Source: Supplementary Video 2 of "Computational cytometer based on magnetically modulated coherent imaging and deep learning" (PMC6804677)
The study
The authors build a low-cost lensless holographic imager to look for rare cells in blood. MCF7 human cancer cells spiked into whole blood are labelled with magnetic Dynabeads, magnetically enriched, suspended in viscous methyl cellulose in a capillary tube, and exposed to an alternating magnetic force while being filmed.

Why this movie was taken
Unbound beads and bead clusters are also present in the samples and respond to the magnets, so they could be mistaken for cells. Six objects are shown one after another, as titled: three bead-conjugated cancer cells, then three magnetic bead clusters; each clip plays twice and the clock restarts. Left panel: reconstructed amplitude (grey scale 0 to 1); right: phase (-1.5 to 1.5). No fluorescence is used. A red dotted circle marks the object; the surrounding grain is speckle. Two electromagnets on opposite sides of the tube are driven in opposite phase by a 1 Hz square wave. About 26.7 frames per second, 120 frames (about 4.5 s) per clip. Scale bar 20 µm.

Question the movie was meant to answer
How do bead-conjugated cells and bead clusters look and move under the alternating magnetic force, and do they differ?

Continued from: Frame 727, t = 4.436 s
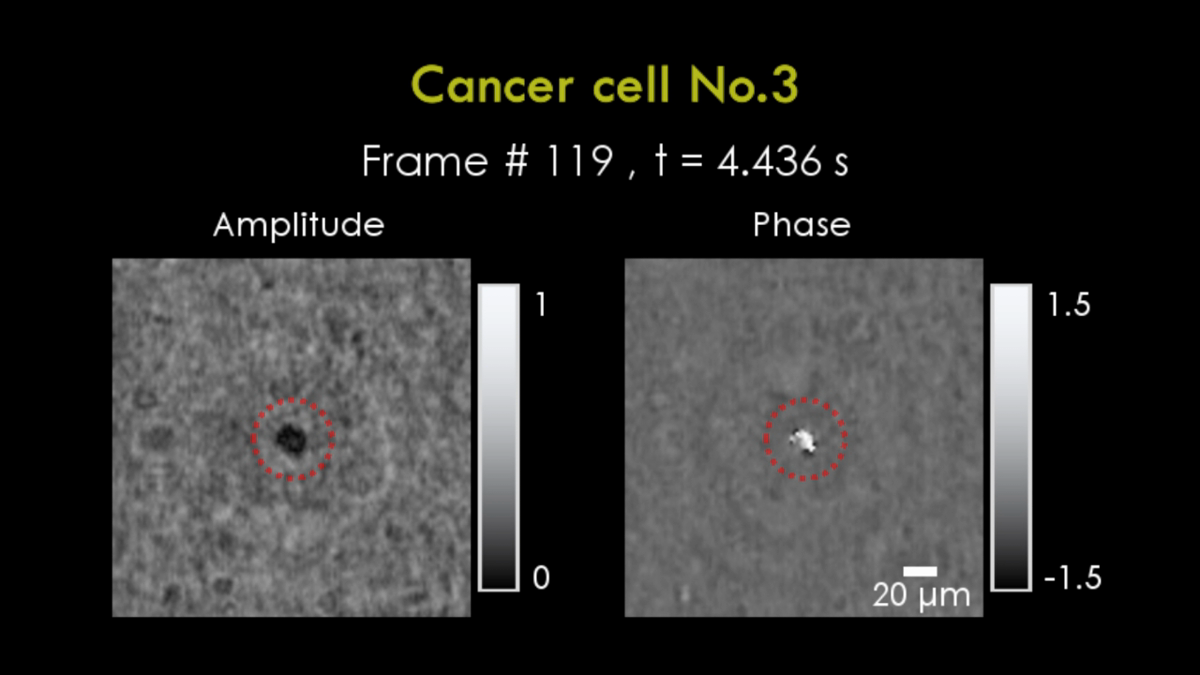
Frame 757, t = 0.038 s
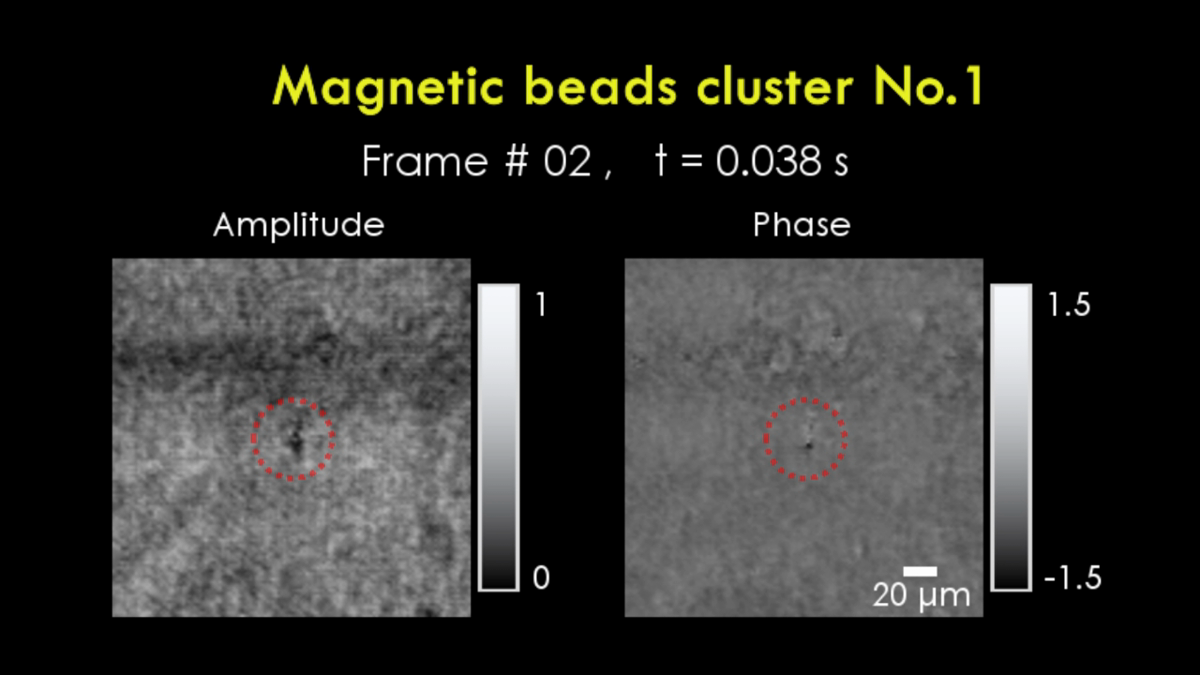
A cluster of magnetic beads with no cell now replaces the third cancer cell; the clock restarts and the surroundings differ, so the cell has not shrunk or come apart. The cluster has only a small, ragged absorbing core, roughly 8 by 15 µm, with a fainter, broken extension that makes it about 25 µm long. Magnetised beads attract one another end to end along a field, so this may be a short, loose chain, though beads that simply stuck together earlier could look the same.

The cluster's phase is just a weak streak with one dark speck, without the strong bright patch seen in every cell. This gives some support to cell bodies contributing to that patch, but the cluster may also hold fewer beads, or be in a different pose.

With no cell to drag, this cluster should move farther per bead than the cells did, and its elongated form could swing to follow the field. Neither can be judged 0.038 s into the run.

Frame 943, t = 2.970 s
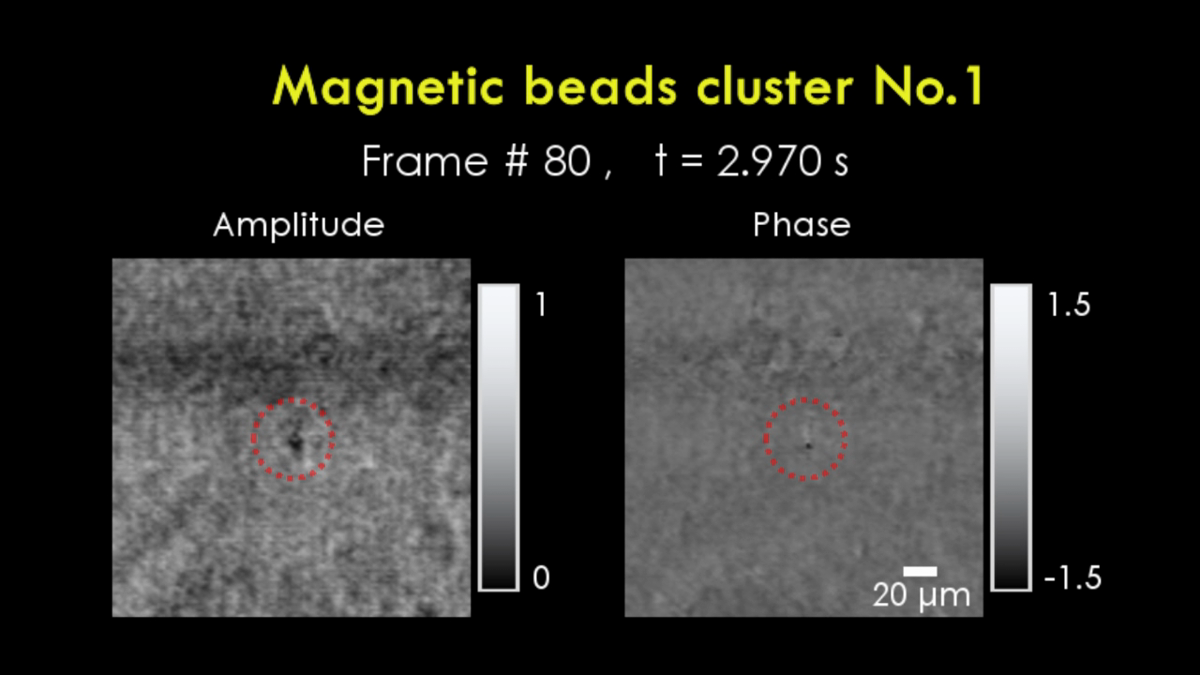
The bead cluster rocks back and forth with the magnets but does not travel. The clip has restarted, so this is the same run replayed. The cluster's long axis swings by about 10°, leaning one way through the first half of each second and the other way through the second half, while its dark core keeps its place to within a micrometre or so of steady neighbours. At 2.97 s it is near the end of one lean; its extension looks fainter there, a dimming of about half a second that later recovers.

An elongated string of induced moments feels a torque towards the field, so the cluster probably follows a field whose direction differs between the two magnets. Unlike the cells, it shows no large early turn, perhaps because it began close to the field direction. My expectation of swinging is supported, but that of larger travel is not: pull grows with bead number while drag grows roughly with overall width, so a small cluster can be slow even without a cell to drag. A tether at one point would also allow swinging without travel, and motion along the light path could be missed.

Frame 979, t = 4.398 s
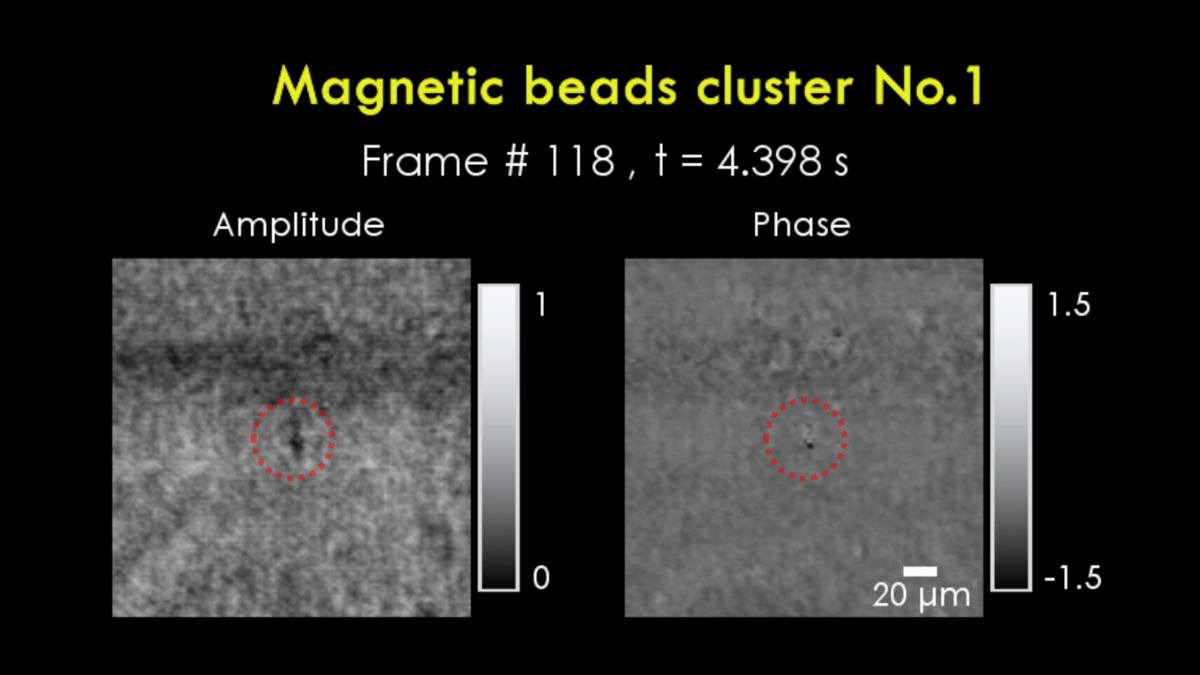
The bead cluster keeps rocking with the magnets to the end of its run, still without travelling. Its long axis swings by about 10° in each cycle, and its core keeps within about a micrometre of its steady neighbours. At 4.40 s it has completed the lean it shows in the first half of every cycle. The core and its extension are longer again than at 2.97 s, so the earlier shortening was not a lasting loss or repacking of beads.

The phase speck is stronger at 3.46 and 4.40 s than around 2.5-3 s, but this strength varies more slowly than the magnets, so it may reflect depth or the imaging rather than the rocking itself. Because the axis turns freely in both directions, the cluster is not fully stuck, though it could still be tethered at one point to the tube wall.

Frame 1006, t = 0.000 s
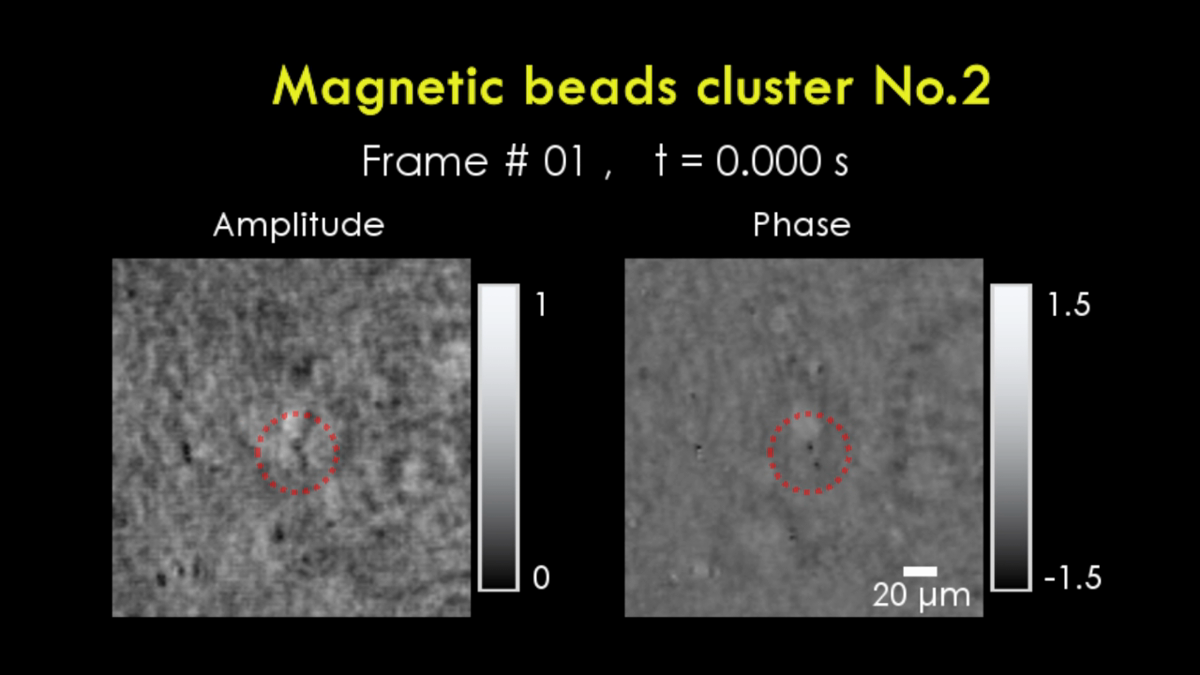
A second bare bead cluster now replaces the first, so the fainter object is not the first cluster breaking up: the clock has restarted and the surroundings are different. This one probably holds very few beads. Absorption is limited to a thin, broken line about 15-18 µm long, barely darker than the speckle, and the phase shows two dark specks about 12 µm apart with no broad bright patch. None of the cells looked like this, which adds some support for a cell body contributing to that patch.

The line could be a short, loose string of beads drawn end to end by their induced magnetism, or two small groups that merely lie close together. Several neighbours are similar specks or short rods, a few lying in roughly the same direction, so they may be other unbound beads aligned by the field. If so, they are poor fixed landmarks, because they should respond to the magnets too. Movement cannot be judged at time zero.

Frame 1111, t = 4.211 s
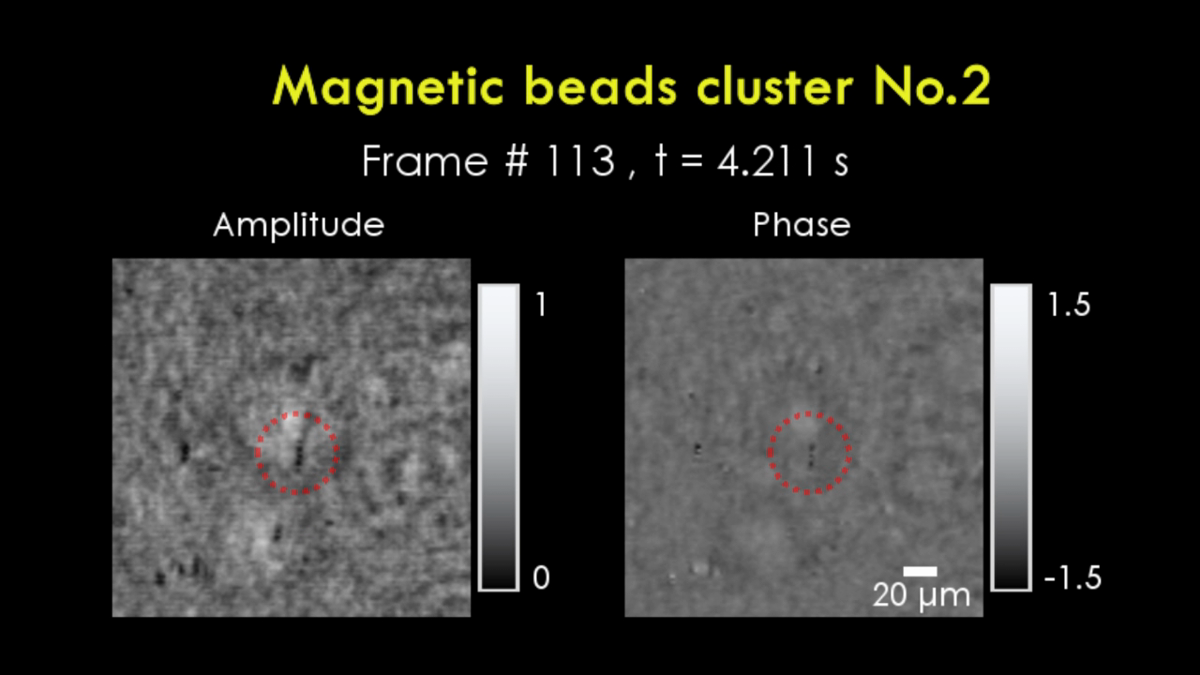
The bead cluster draws into an ordered, upright string almost at once, then rocks each time the magnets switch. Its faint, tilted line has swung by about 25° and become a darker row of about four spots by 0.25 s. It then persists as a string roughly 16-20 µm long, centred within a micrometre or two of its starting place. My alternative of two unrelated groups now looks weak. Induced dipoles are known to draw beads into chains that lie along the field (PMC11020374), which fits this alignment, although a small depth change could also sharpen the row.

The chain leans one way at 0.71 and 2.74 s and the other way at 1.43, 3.46 and 4.21 s, in opposite halves of the magnet cycle. The whole swing is about 13°, and each new lean is mostly reached within about 0.2 s, as expected of a thin body turning against viscous drag. Two neighbouring rods swing in step by similar angles, so the field direction, not something particular to this chain, sets the motion. Unlike the cells, the chain shows no bulky body turning over.

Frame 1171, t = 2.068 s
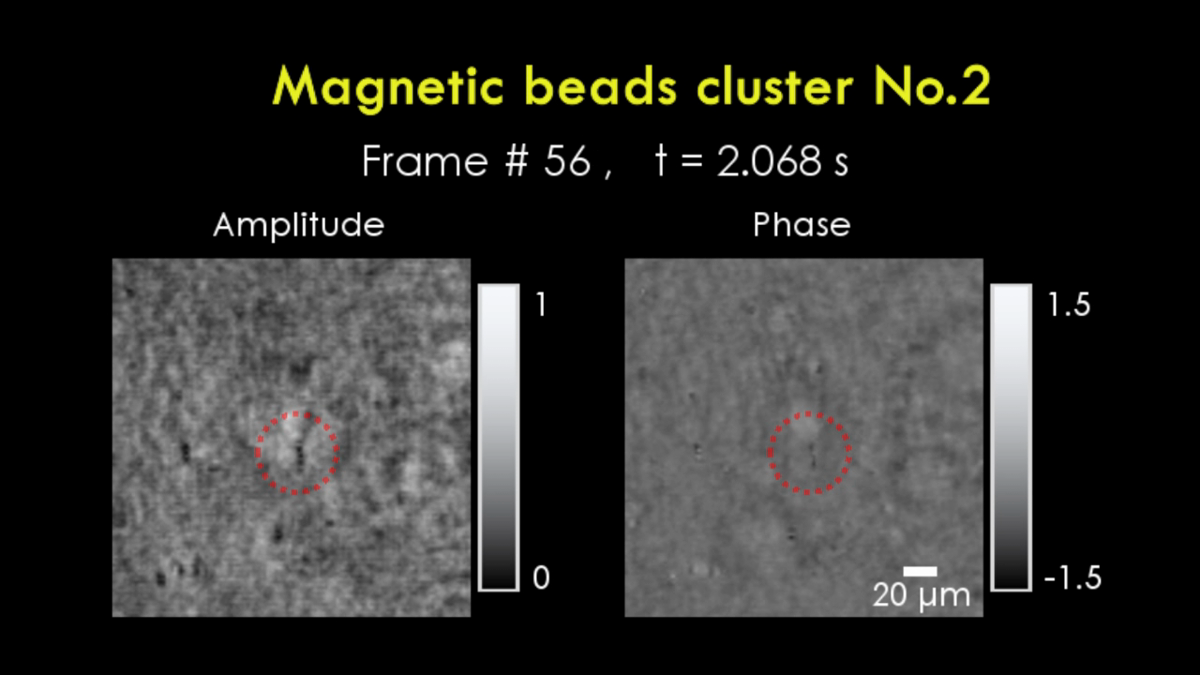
The bead chain rocks back and forth with the magnets after one early, lasting alignment. The clip has restarted, so the tilted, broken line at 0.04 s is the original start, not the chain falling apart. The beads form a steep row of about four spots within the first quarter second, well inside one stroke of the magnets.

The chain then leans one way at 0.87 and 1.73 s and the other way at 0.53 and 1.24 s, matching the earlier clock-to-lean pattern, and the neighbouring rods tilt similarly. This strengthens the rocking reading: induced moments probably keep the long axis following a field whose direction differs between the two magnets. At 2.07 s the row is nearly upright because it is between poses, just after a switch. Its phase spots are also fainter at 1.73 and 2.07 s, so some tipping or shifting in depth is possible. The chain's centre stays within a micrometre or two, so the torque is visible but the alternating pull produces little travel.

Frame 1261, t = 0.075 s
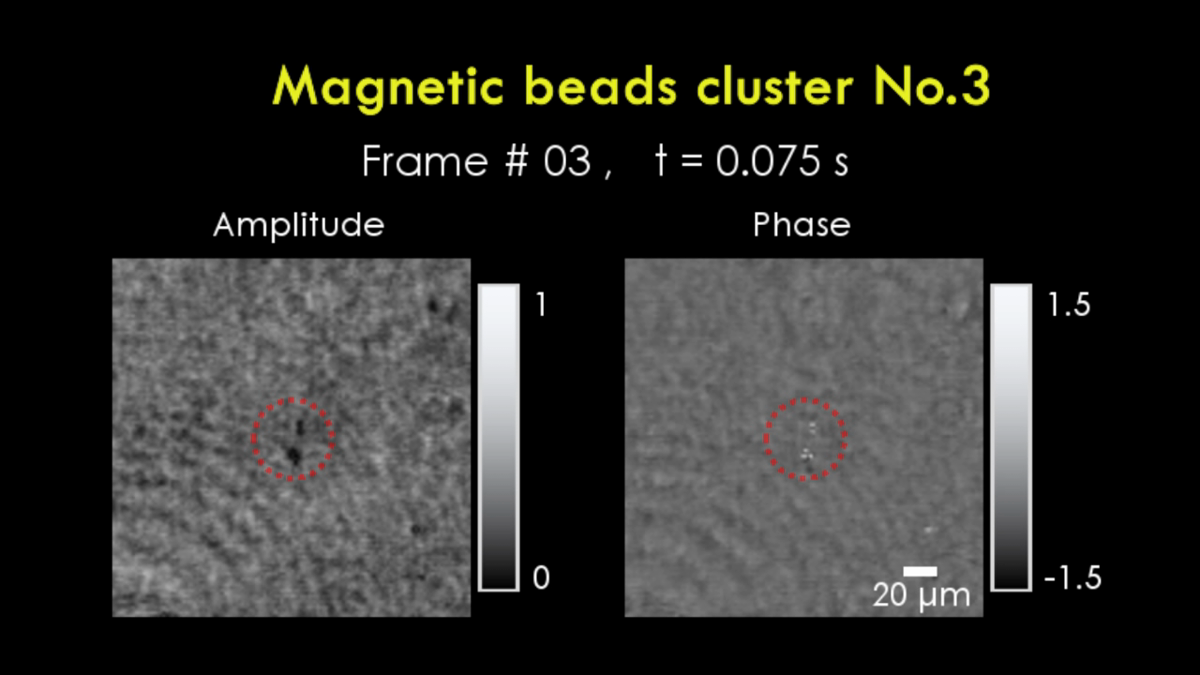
The second bead chain keeps rocking with the magnets to the end of its run. Its row of spots leans one way at 2.67 and 3.87 s and the other way at 3.27 and 4.47 s, which fall in opposite halves of the 1 Hz cycle, while its centre stays within about a micrometre. This repeatability makes speckle an unlikely cause and supports induced moments following a changing field direction. The chain fades in phase at 4.47 s, so a small depth change or out-of-plane tip may accompany the swing.

A third bare cluster then replaces it. It consists of two absorbing groups, a short rod and a thicker clump, about 17 µm apart and spanning roughly 28 µm. The phase shows only separate bright specks over them, again without the cells' broad patch. The groups could be linked by beads too faint to see, or be separate aggregates that attract once magnetised. Whether they close up or turn together should help decide, but 0.075 s is too early to tell.

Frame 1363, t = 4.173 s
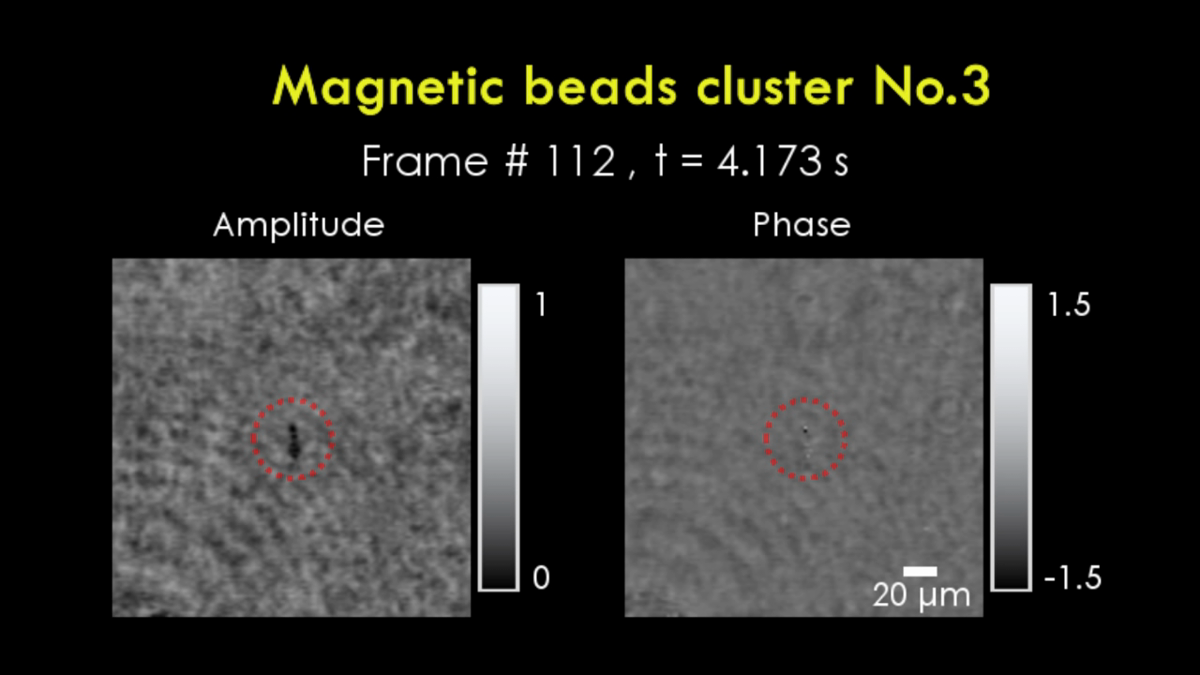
The two bead groups draw together into one chain, which then rocks with the magnets. A gap still separates the short rod from the thicker clump at 0.79 s. By 1.39 s they touch, and the span has shortened from about 28 to 20-22 µm. They stay joined in both halves of the cycle through 4.17 s, so this is a lasting merger rather than an oscillation. Induced moments lying end to end probably attract, and that force rises steeply as the gap closes, which would let them cross several micrometres of viscous medium. A tether of unseen beads folding up, or tipping out of plane, could also shorten the span.

The joined chain leans one way at 1.39 and 3.46 s and the other way at 2.86 s, in opposite halves of the cycle, matching the second cluster. Its broad end is narrower by 4.17 s, perhaps as beads fall into line or the chain rolls. The centre travels little, and no rounded body appears as it did in the cells.

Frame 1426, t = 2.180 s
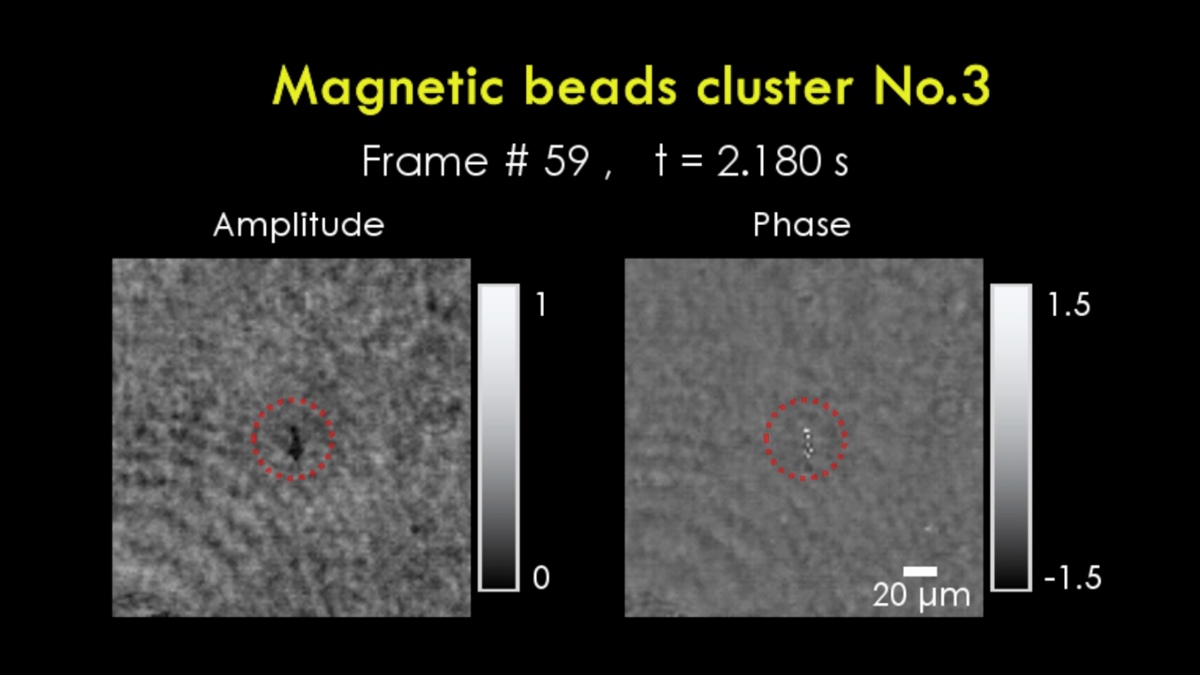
The two bead groups close on each other slowly, then snap into one chain, which supports magnetic attraction. The clip has restarted, so the separated groups at 0.00 s are the original start, not the joined chain splitting. The gap narrows only from about 6.5 to 5 µm in the first second, halves by about 1.25 s, and is gone by 1.35 s. Both outer ends move inward by about 3 µm against steady neighbours, as mutual attraction predicts. Force between induced moments rises steeply at short range, so a late acceleration is expected; a magnet switch near 1 s could also have helped to time it.

The separate groups hardly change their shared direction when the magnets switch near 0.5 s, whereas the joined chain swings by about 14°, so an unseen tether already making them one rod looks unlikely. The joined chain leans one way at 1.69 s and slightly the other at 2.18 s, and it had that second lean at 4.17 s, so the rocking repeats. Its phase specks are stronger at 2.18 than at 4.17 s, so that signal does not simply track the cycle; slow rolling or speckle could be involved.

